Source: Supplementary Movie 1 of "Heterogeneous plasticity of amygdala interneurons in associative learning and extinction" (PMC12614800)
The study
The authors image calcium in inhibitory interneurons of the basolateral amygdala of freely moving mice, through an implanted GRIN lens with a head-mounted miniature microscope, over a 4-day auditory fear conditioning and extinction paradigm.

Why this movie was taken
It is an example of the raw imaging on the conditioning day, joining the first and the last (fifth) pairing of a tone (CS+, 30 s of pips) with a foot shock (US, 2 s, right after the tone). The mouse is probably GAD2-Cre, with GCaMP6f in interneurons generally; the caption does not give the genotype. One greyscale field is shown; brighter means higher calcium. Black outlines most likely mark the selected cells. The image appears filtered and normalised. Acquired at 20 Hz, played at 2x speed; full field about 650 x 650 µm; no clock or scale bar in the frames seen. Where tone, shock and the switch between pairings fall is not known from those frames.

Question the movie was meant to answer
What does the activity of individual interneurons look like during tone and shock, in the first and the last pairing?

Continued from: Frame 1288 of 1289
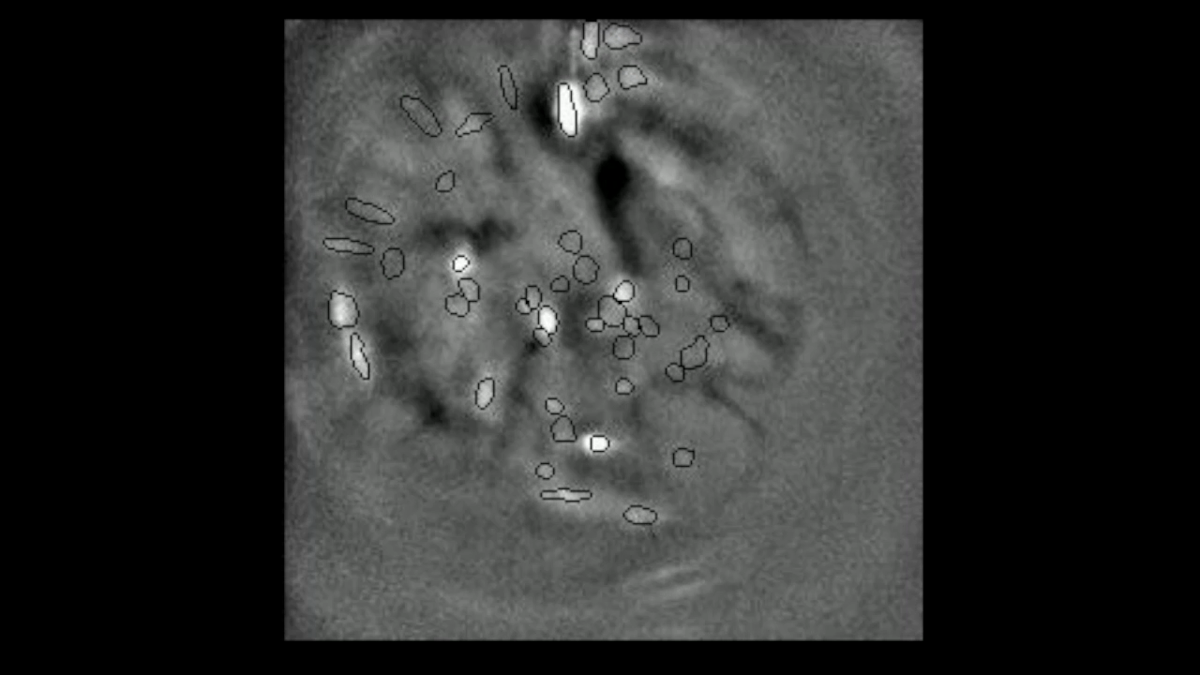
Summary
Basolateral amygdala interneurons release GABA onto projection neurons and each other, shaping when fear circuits can fire and learn. GCaMP6f reports their recent spiking as calcium. Before the first tone (frame 91) activity was sparse and uneven. The tone (frames 112–558) brought no broad recruitment, only two brief events in which a few separate cells fired together, about 14 and 21 s in (near frames 322 and 427). The first shock (frames 559–588) recruited a selective set within 0.2–0.8 s, with edge cells following by more than a second, while others dimmed. After it ended (frames 604–643) some cells decayed while others rose late, so activity did not simply reset.

A title covered the switch at frames 646–733, and pairings two to four were not shown. At the fifth pairing (frame 736) several cells were already bright before the tone. The tone (from frame 754) brought a small joint flash at its onset, slow rises in a few cells and, in the small cell beside the transverse vessel, a climb lasting until the display limit, but no shared ramp. The shock (from frame 1204) again drove a sparse sequence, partly with the same cells, which outlasted it (frame 1288). Shared aversive input followed by local inhibition and slower feedback would explain this, but those routes were not measured.

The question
The movie answers partly. In both pairings most interneurons change little during the tone, whereas the shock drives a minority strongly, at different latencies, and dims a few. By one criterion about 17 of some 44 outlined cells rose during the first shock and about 10 during the fifth, counting some that may only catch a neighbour's glow. The small central-cluster cell responds to both shocks and also joins the brief events within the tones, so it belongs to a readily co-activated set rather than a shock-only one. The early first-shock responder fires later, more weakly and more briefly in the fifth, and an elongated cell near the large vessel goes from a modest to the leading response. The small cell beside the transverse vessel dims at the first shock and brightens at the fifth. The fifth pairing also starts from a different baseline (frame 736). The flash at the fifth tone's onset starts so close to the speaker symbol that it may be tone-evoked or chance. One trial at each end, without behaviour, cell identity or a tone-only control, cannot show that learning caused these differences. The brightest cells sit at the display limit, which hides further rises.

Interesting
First, the strong central cell dims at both shocks and then recovers, partly after the first and fully after the fifth. Shock-recruited interneurons may inhibit it. The small central-cluster cell's equally bright burst in the first tone was accompanied by much less dimming, and sideways movement was under about 1 µm, so neither a neighbour's filter halo nor lateral shift is enough; a focus change remains possible. I am fairly sure of the pattern but unsure of its cause. A calcium-independent fluorophore to track focus, then silencing VIP cells during shock, would test this.

Second, the rounder edge cell rises only after the first shock but starts about a second before the fifth, then rises again during and after it. Its response may have moved earlier as the shock became predictable, or a spontaneous rise may have fallen there by chance. I am fairly sure of the timing but not of its meaning. Many trials, including tones with the shock omitted or delayed, would show whether the early rise follows expectation.

Third, the late abrupt responder and the elongated edge cell, quiet before the first tone, are bright before and through the fifth. This could be a lasting arousal or contextual-fear state. I am fairly sure of the change but not its meaning, because separate normalisation or raised resting calcium could contribute. Continuous recording across all pairings, with shock-free and context-change controls, would test it.

